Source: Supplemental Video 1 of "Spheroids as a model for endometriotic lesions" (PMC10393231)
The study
The authors combine human epithelial and stromal cell lines in 3D culture to build an in vitro model of endometriotic lesions, and examine its structure, gene expression and invasion into a model of the peritoneum.

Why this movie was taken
It is part of the basic description of the culture. Two immortalized human endometriotic lines, 12Z epithelial cells expressing RFP (red) and iEc-ESC stromal cells expressing Azurite blue (blue), were mixed at about 1 epithelial to 50 stromal cells and placed in nonadherent agarose micro-molds (wells 400 µm in diameter) without added scaffold. No drug or hormone treatment is mentioned for this movie. It is a representative live time-lapse covering the first 3 days of culture; a single merged red and blue view, with black bars at the left and right. The frame interval and the microscope used for this movie are not given, and no clock or scale bar is visible in the first and last frames.

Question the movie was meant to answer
How, if at all, do the shape of the cell aggregate and the positions of the epithelial and stromal cells within it change over the first days of co-culture?

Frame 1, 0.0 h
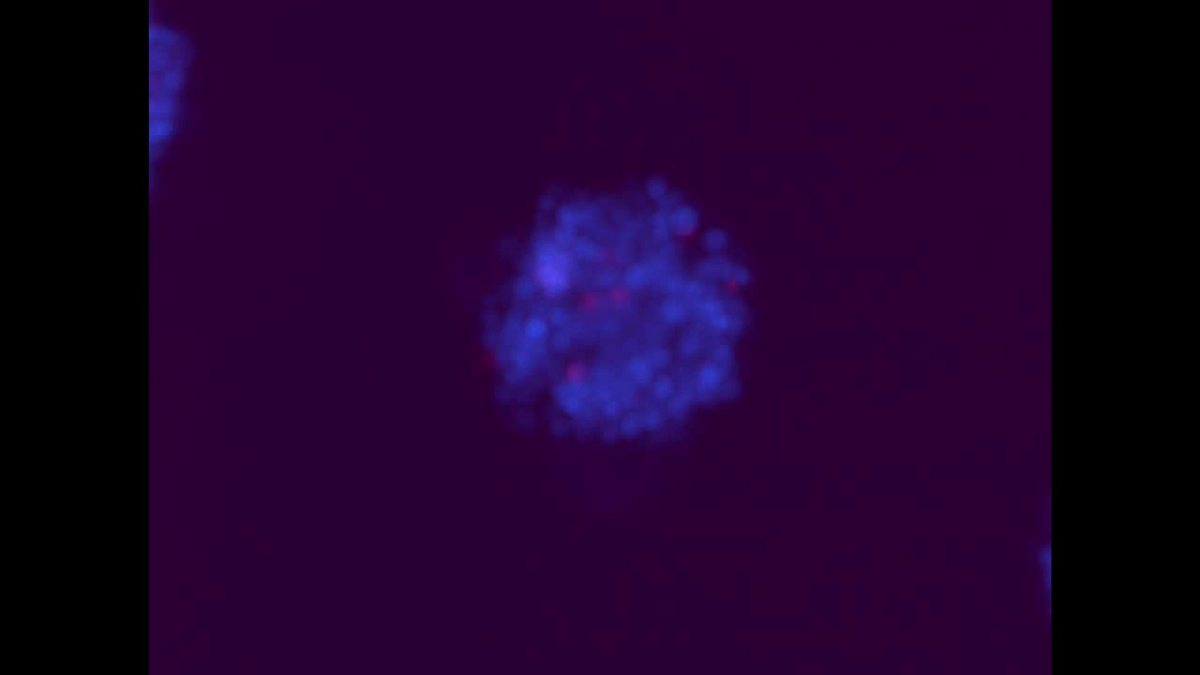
Two human endometriotic cell types have settled together into a nonadherent agarose well and are just beginning to become a tissue. Azurite marks the iEc-ESC stromal cells and RFP the 12Z epithelial cells, seeded at about 50 to 1. Because the cells cannot grip agarose, they can attach only to one another and to any matrix they secrete. In other spheroid cultures, cadherins and integrin-bound matrix first link the cells, then actomyosin contraction pulls the loose pile into a compact, smooth ball. Where two cell types differ in adhesion or cortical tension, they can also sort, with the less cohesive type usually ending up outside. The movie tests whether this mixture compacts and whether the epithelial cells change position, as a lesion-like arrangement would require.

At this point the stromal cells are gathered but barely integrated: many are still round and individually distinct, the margin is ragged with cells protruding from it, and dimmer gaps interrupt the mass. The few RFP-positive epithelial cells lie singly, some over the middle and others at the rim, so no sorting is evident. Those over the middle could be inside or on the near or far surface, since the view appears to merge depths. The bright patch carrying both signals is probably overlapping cells.

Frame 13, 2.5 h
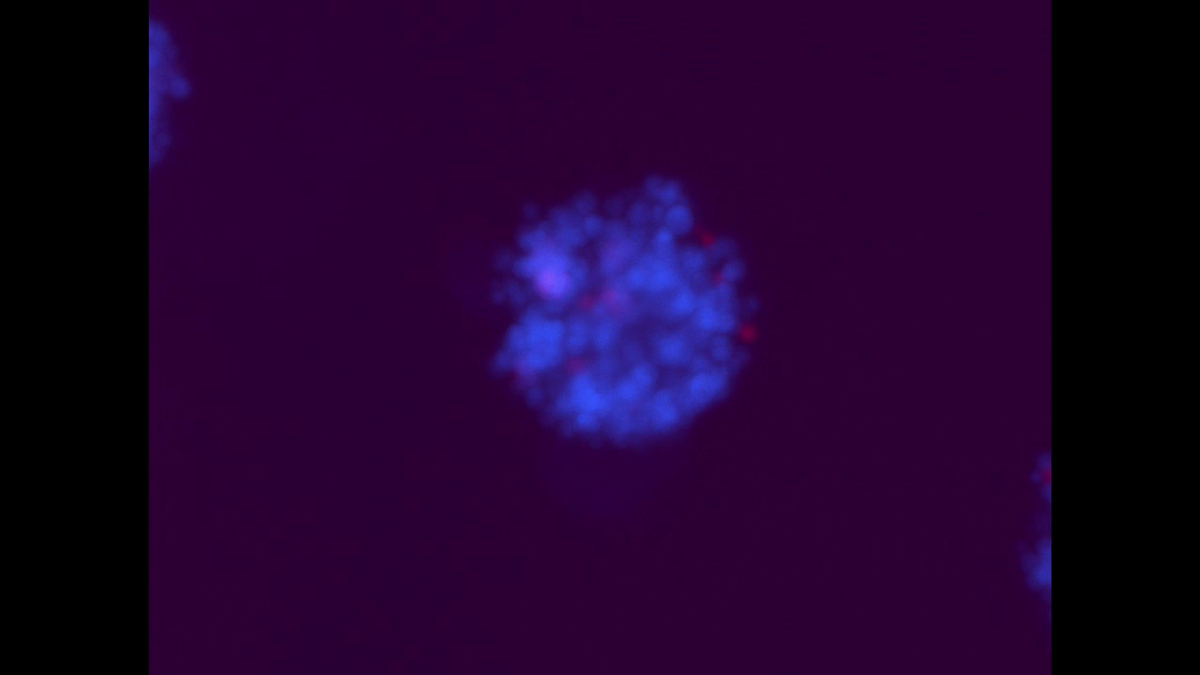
The stromal cells are linking into local clumps, the first step from a loose pile toward a tissue, but the aggregate as a whole has barely compacted. Its width falls by less than a tenth and its height not at all. The Azurite-positive cells are now grouped into brighter clusters separated by darker clefts, and the margin is rounder, most clearly along the lower edge, while loose round cells still stud the upper and left sides. New cell-cell contacts, probably cadherin-based, would be expected to draw neighbours together locally before tension can act across the whole mass. Closer packing could explain the brighter Azurite, although a change of focus or more reporter could too.

The RFP-positive epithelial cells have shifted by roughly a cell diameter or more, with several at the right rim and others still over the middle. Such shuffling probably reflects being carried by rearranging stromal neighbours as much as active crawling. There is no consistent inward or outward movement, so sorting is not yet evident. The patch carrying both signals persists, which fits cells held together there.

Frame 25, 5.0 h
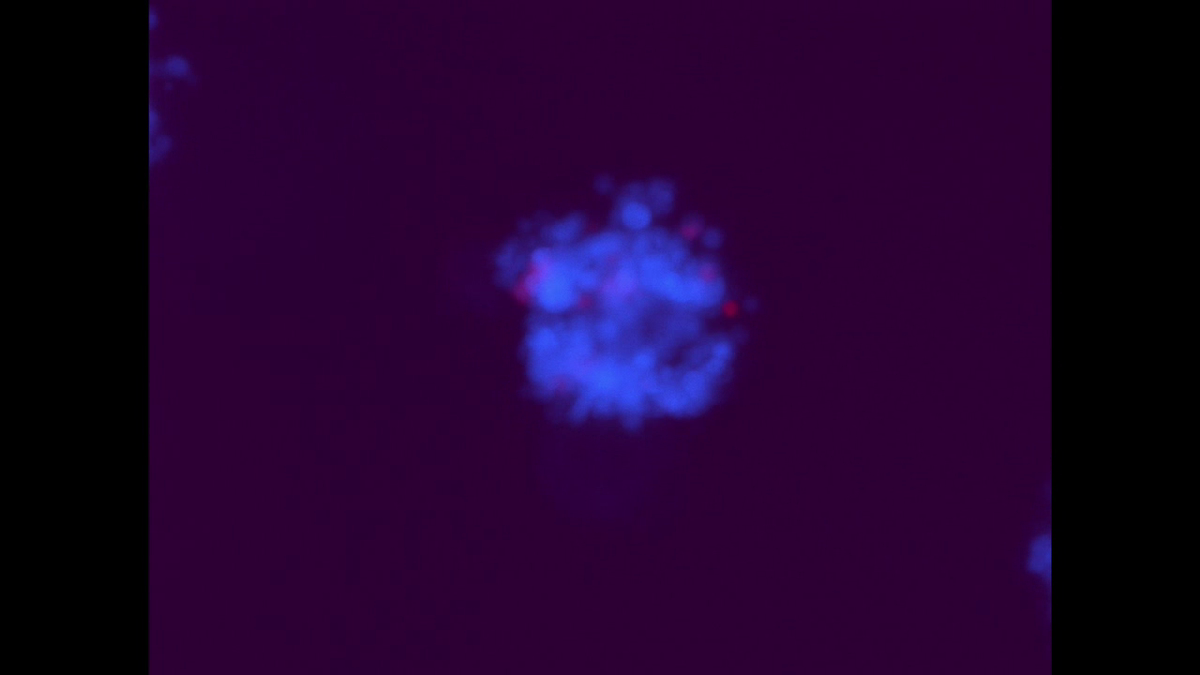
The stromal cells are now pulling the aggregate together as a whole: its main body shrinks by about a tenth in both width and height, or a fifth in projected area, while separate clumps fuse into broad, continuous bands. Individual round outlines fade as cells press together, and Azurite brightens, mostly late in the interval, which fits denser packing, although focus or reporter level could contribute. Actomyosin tension transmitted through the new contacts probably drives this. It is uneven: a gap opens near the lower right margin and persists, probably where cohesion is weak, while poorly attached cells are left outside at the top and upper left as the body retracts.

The RFP-positive epithelial cells at the right rim shift inward with the shrinking margin but remain peripheral, suggesting passive carriage rather than sorting. The earlier mixed patch has separated into epithelial cells at the left edge beside a bright stromal clump, so its persistence did not show a stable arrangement; rearrangement or rotation could explain this.

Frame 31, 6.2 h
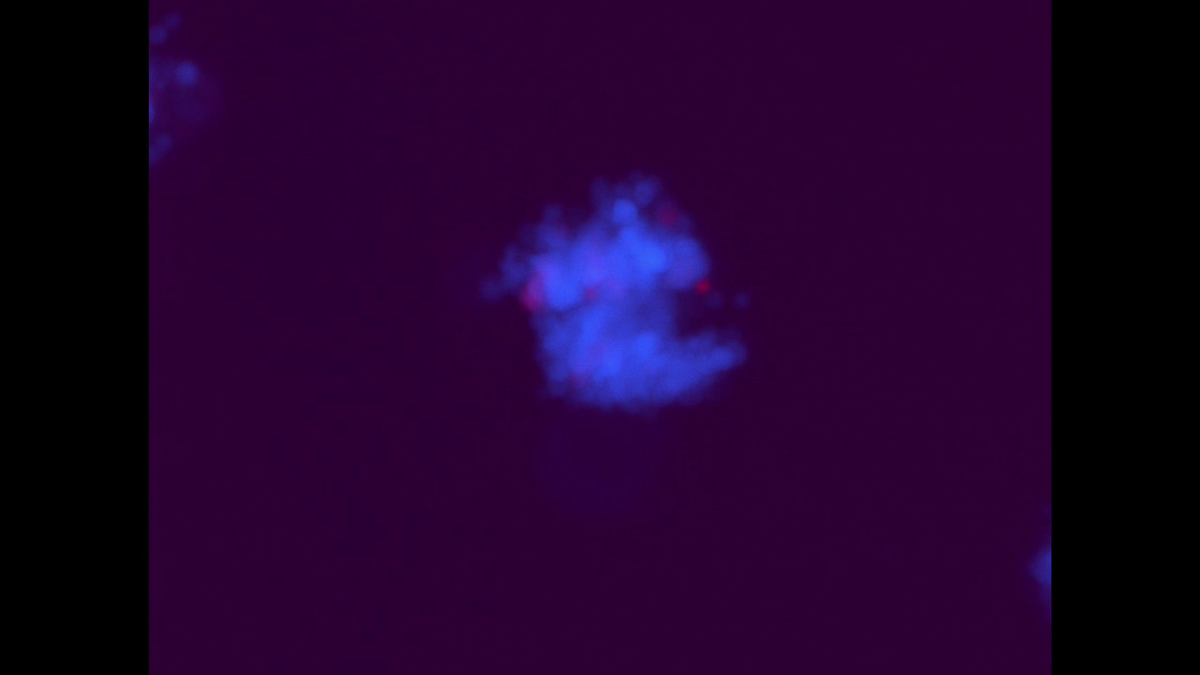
The contracting stromal cells have split the aggregate's weakest side, turning the small gap near the lower right margin into a deep cleft open to the outside. The body is now C-shaped, with an upper lobe and a tapering lower arm still joined on the left. Actomyosin tension probably pulled each lobe toward its own better-bonded cells faster than sparse contacts could bridge the thin region between them. Rotation of the aggregate could also have exposed the cleft.

Elsewhere cohesion is gaining: the upper lobe's stromal cells merge into a smoother mass, the left and lower margins draw in, and the round cells at the top now abut the body. Some cells left outside are therefore being recaptured, though two dim stromal cells remain stranded beyond the cleft.

The RFP-positive epithelial cell at the right rim moves inward with the upper lobe and stays on its edge, and the left group remains peripheral. This again favours carriage over sorting; another right-side cell is no longer distinct, perhaps covered or out of focus.

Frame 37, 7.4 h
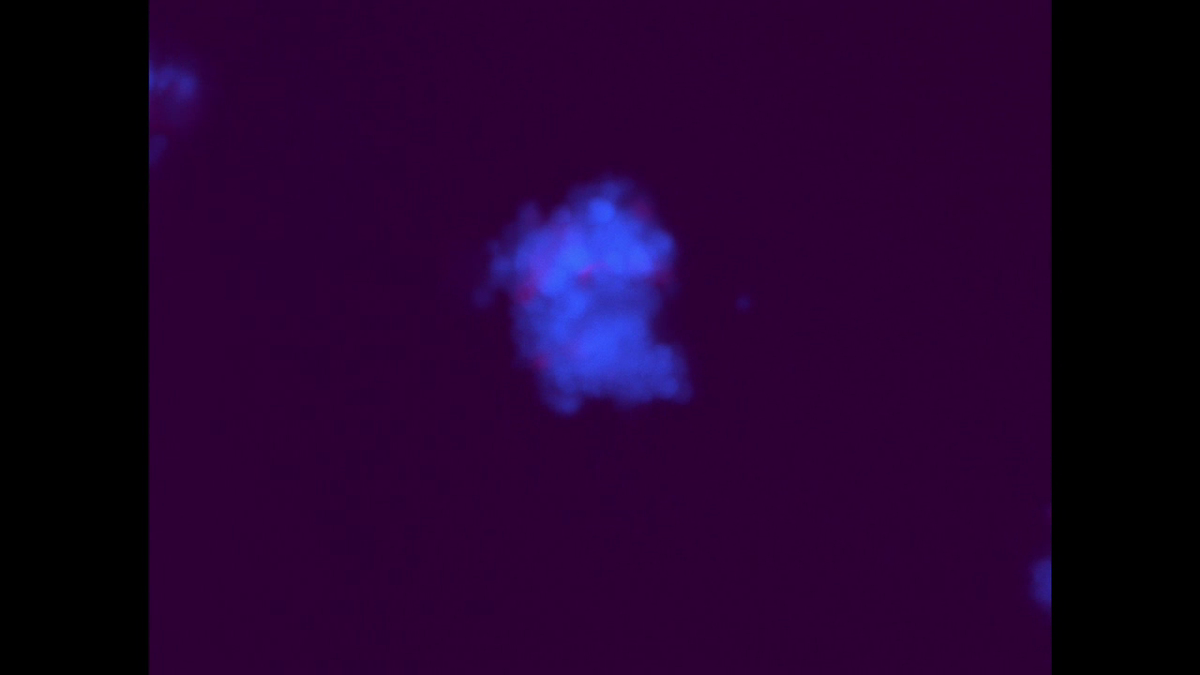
The stromal cells are resolving the cleft by withdrawing its lower arm, so the aggregate continues to contract as one piece instead of splitting. The long, tapering arm becomes a short, blunt shoulder, while the cleft's floor does not fill outward, leaving a shallow notch. Actomyosin tension transmitted through the arm's cell-cell contacts probably reels its cells back into the body, since this reduces exposed surface; rotation could also foreshorten it. The open cleft was therefore a transient result of uneven contraction, not the start of fission.

Compaction is directional: the aggregate narrows while its height barely changes, and round cells still roughen the margin. Of the two stranded stromal cells, the outer stays behind while the inner is no longer seen, either recaptured or out of focus.

The RFP-positive epithelial cell at the right rim moves inward with the upper lobe and now lies dimmer against its edge, perhaps partly covered by stroma. Another becomes clearer at the lower left margin, so there is still no consistent sorting.

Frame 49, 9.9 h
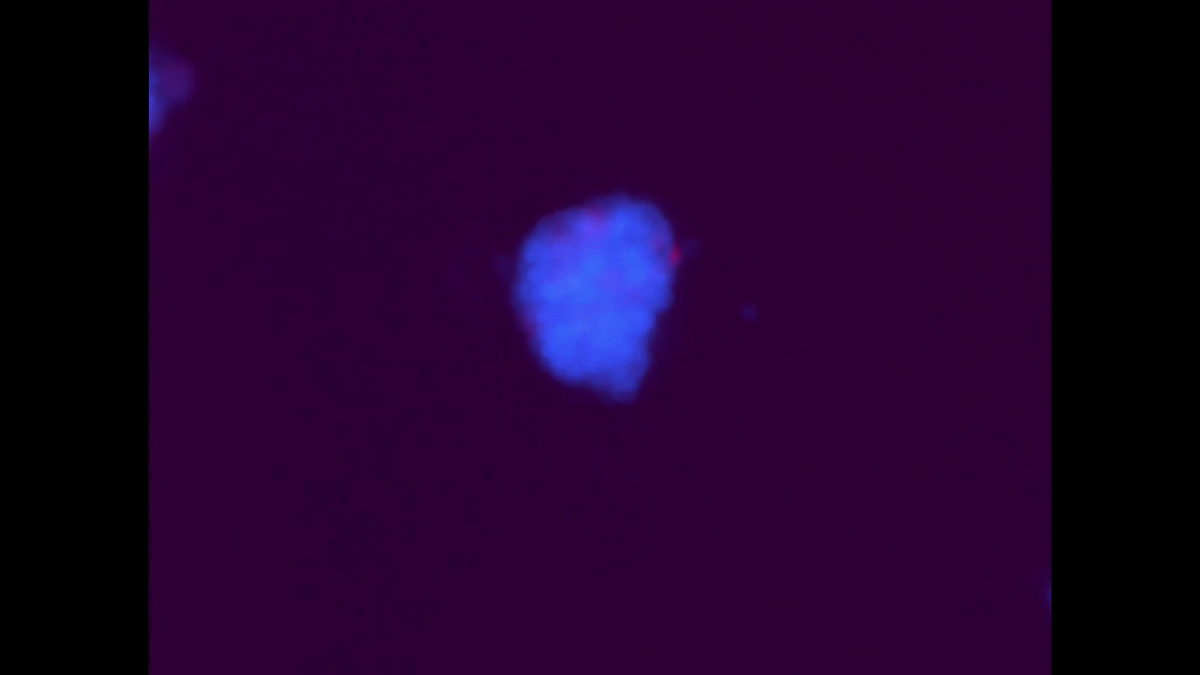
The stromal cells have turned the notched cluster into a compact, nearly smooth body, so cohesion and tension now act across the whole aggregate. The lower shoulder withdraws first, straightening the notched side; the margin then rounds, leaving a blunt lower tip. Both width and, more modestly, height shrink, so compaction is no longer confined to one direction. Individual stromal outlines largely disappear as most protruding cells join the surface, probably through spreading contacts and cortical actomyosin tension. Rotation may contribute to the shape change, and the apparent jumps follow repeated images, so they do not reveal contraction speed.

An RFP-positive epithelial cell stands out at the right rim, so if it is the one seen earlier, stroma has not engulfed it. Others over the middle and left are fainter, perhaps buried, rotated away or obscured by denser tissue; another signal lies near the top. Sorting remains unproven. The outlying stromal cell on the right still has not rejoined, consistent with its lack of contact.

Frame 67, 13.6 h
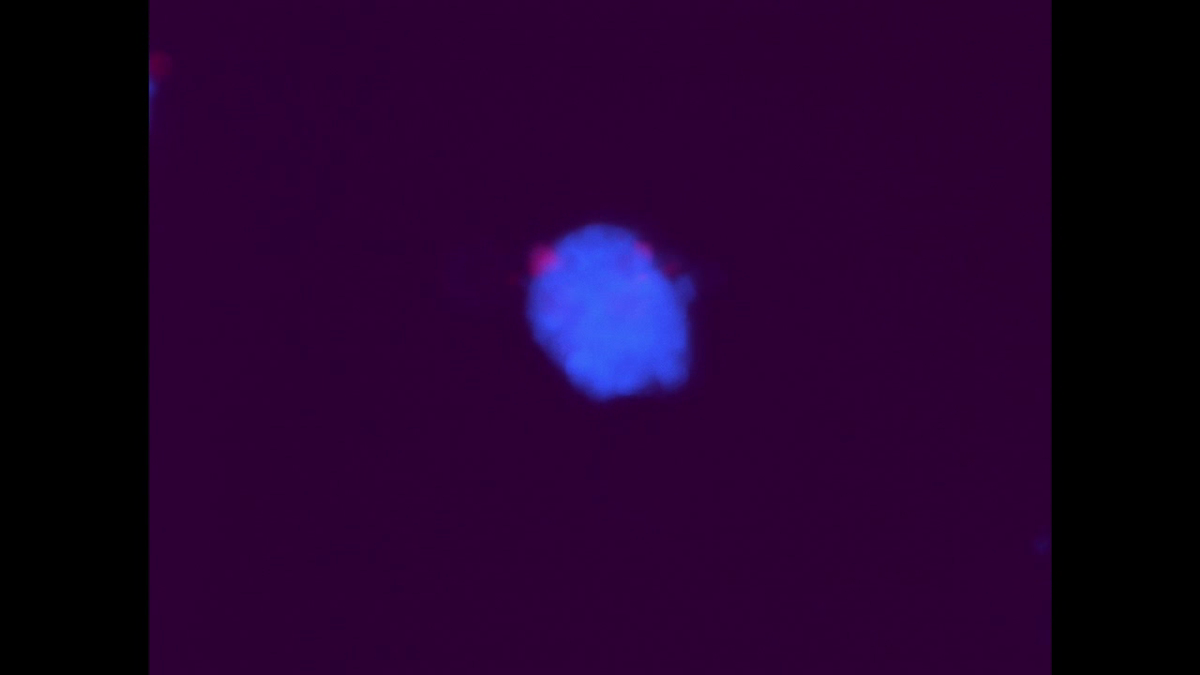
The stromal cells keep rounding the aggregate into a cohesive, tissue-like body that now turns largely as a unit. It loses about an eighth of its height with little change in width, and the blunt lower tip shortens. Late in the interval the upper epithelial cluster, the right-rim epithelial cells, a small stromal bump and the remains of the tip all shift the same way around the body, counterclockwise by roughly 45 degrees. That shared motion indicates rotation, whether from uneven contraction or from fluid disturbance, rather than separate cell migration.

Before this turn, the RFP-positive cluster near the top brightened and came to bulge beyond the stromal margin, where it stays. Tilting could have brought it into profile, but this is the first hint that epithelial cells sit on the outside. A more cohesive stromal core would favour that by leaving them at the surface. With several RFP signals now at the rim and little over the centre, outward sorting is plausible, though dense stroma could hide buried cells. The outlying stromal cell is no longer visible, and its recapture was not seen.

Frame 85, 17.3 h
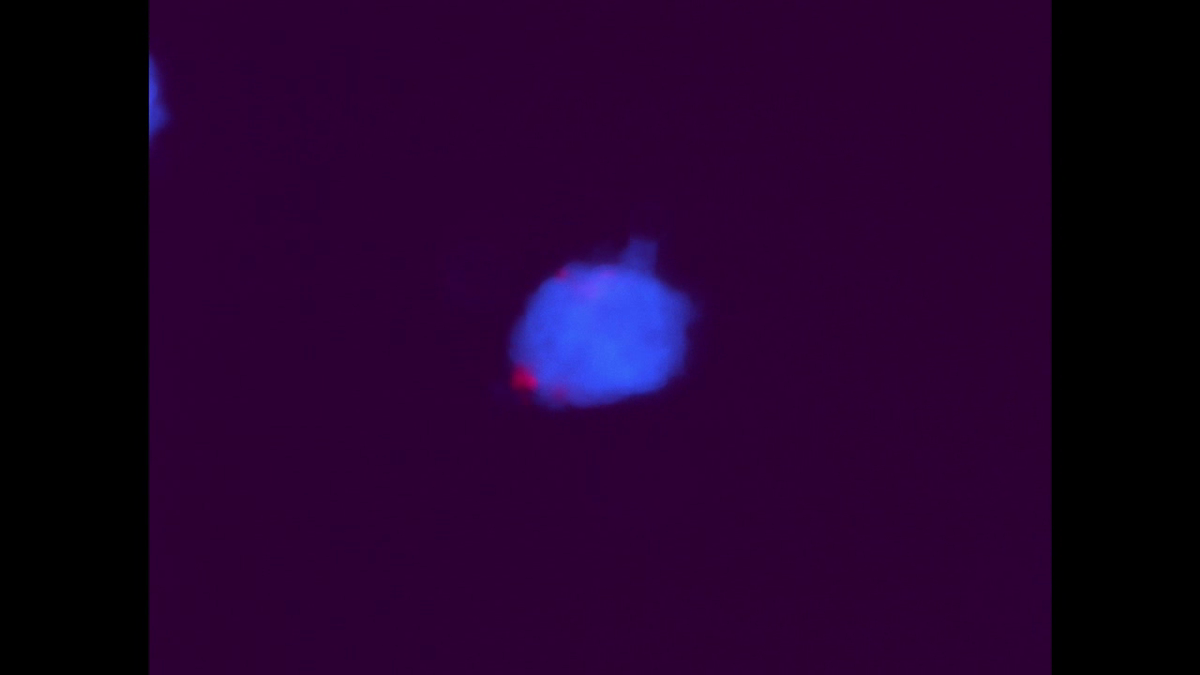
The stromal cells hold the aggregate together as one turning tissue, while overall compaction has become modest. The large epithelial cluster travels from the upper left through the left to the lower left margin, and the smaller epithelial cells and the stromal bump swing counterclockwise with it, by roughly 65 degrees for the body as a whole. Their similar order around the body means this is mainly whole-body rotation, by uneven cell traction or fluid disturbance, not epithelial crawling. It also explains most of the apparent flattening.

Some local remodelling continues. The dim stromal bump lengthens into a blunt outgrowth, perhaps a loosely attached clump tilted into profile or cells still spreading, while the old lower tip is smoothed into the right side. The RFP-positive cluster becomes more compact and sits closer against the body, which fits stronger contact with stroma, although tilt could contribute. It stays at the rim through the turn, strengthening the case for a surface position, but fainter epithelial signals overlapping stroma leave full outward sorting unproven.

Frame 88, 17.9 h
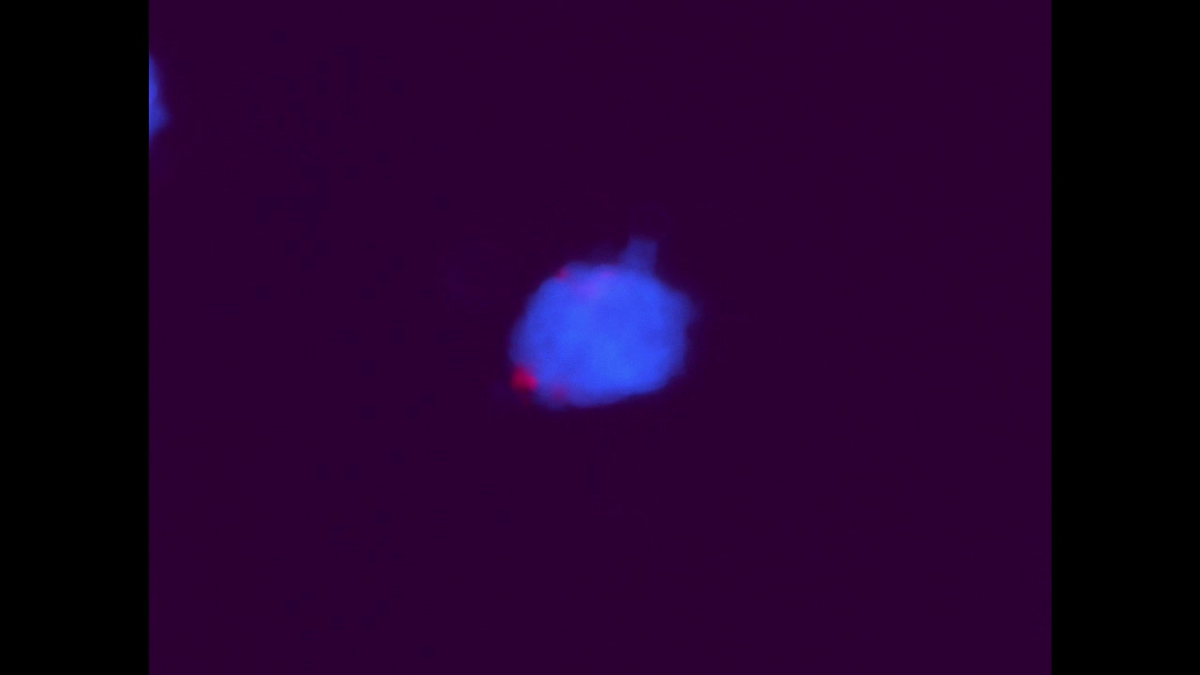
The aggregate shows no visible change: the stromal body keeps its outline, the blunt stromal outgrowth keeps its length and angle, and the RFP-positive epithelial cluster stays at the lower left rim, with the fainter epithelial signals also in place. Even fine texture within the Azurite-positive mass is the same, which living, recently turning tissue would be unlikely to preserve, so this is probably one repeated exposure. It therefore cannot show that rotation has paused, that compaction has finished or that the epithelial cluster is stably anchored at the surface. Those questions, and whether the outgrowth will be drawn back into the body, remain open.

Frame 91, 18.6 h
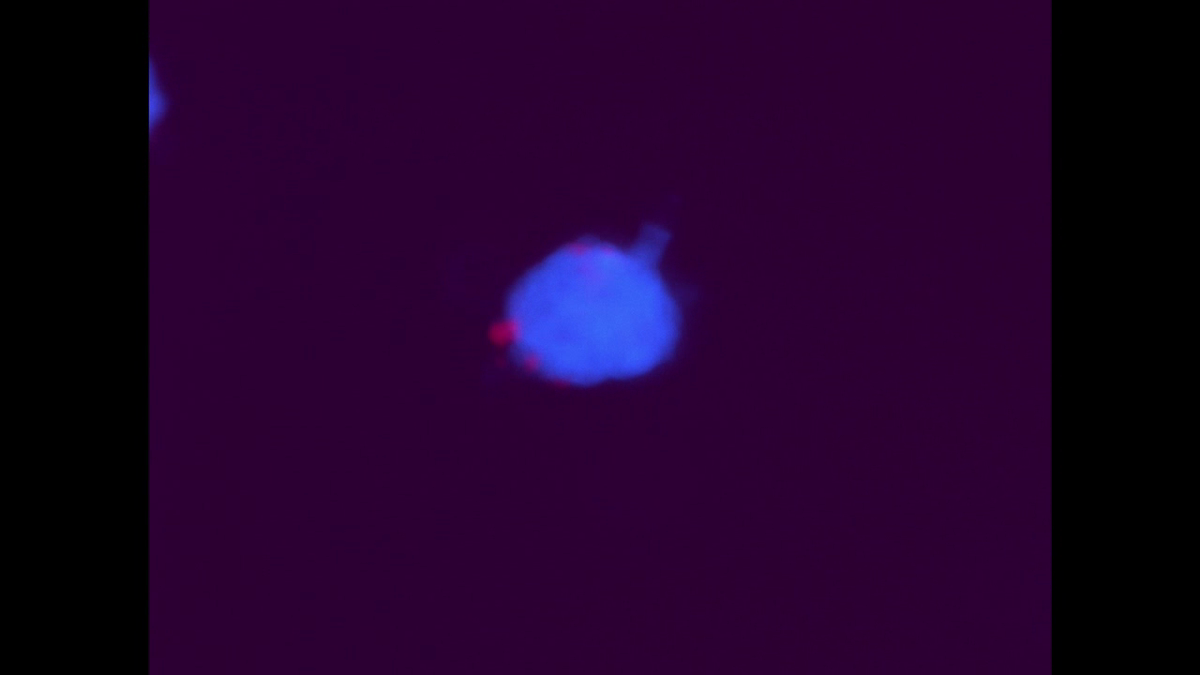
The aggregate has turned back as one body: the large RFP-positive epithelial cluster, the smaller epithelial cells at the top and lower left, and the stromal outgrowth all swing clockwise by roughly 15 to 20 degrees. This reverses the earlier turn, so rotation is not steadily directional. Shifting cell traction or fluid disturbance could rock an unanchored spheroid this way. The whole body also moves upward while the neighbouring aggregate does not follow, as expected for tissue resting loosely on agarose.

Compaction adds little: the stromal body narrows slightly and its right shoulder smooths, probably by contraction or tilt. The outgrowth persists, looking slimmer but not reabsorbed.

The epithelial cluster now bulges clear of the stroma on a narrow contact, so its closer fit at 17.3 h was probably at least partly tilt rather than lasting attachment. A dim RFP signal also appears at the lower margin. With most distinct epithelial signals now at the rim, a surface position gains support, but turning alone could expose these cells, and buried ones may be hidden.

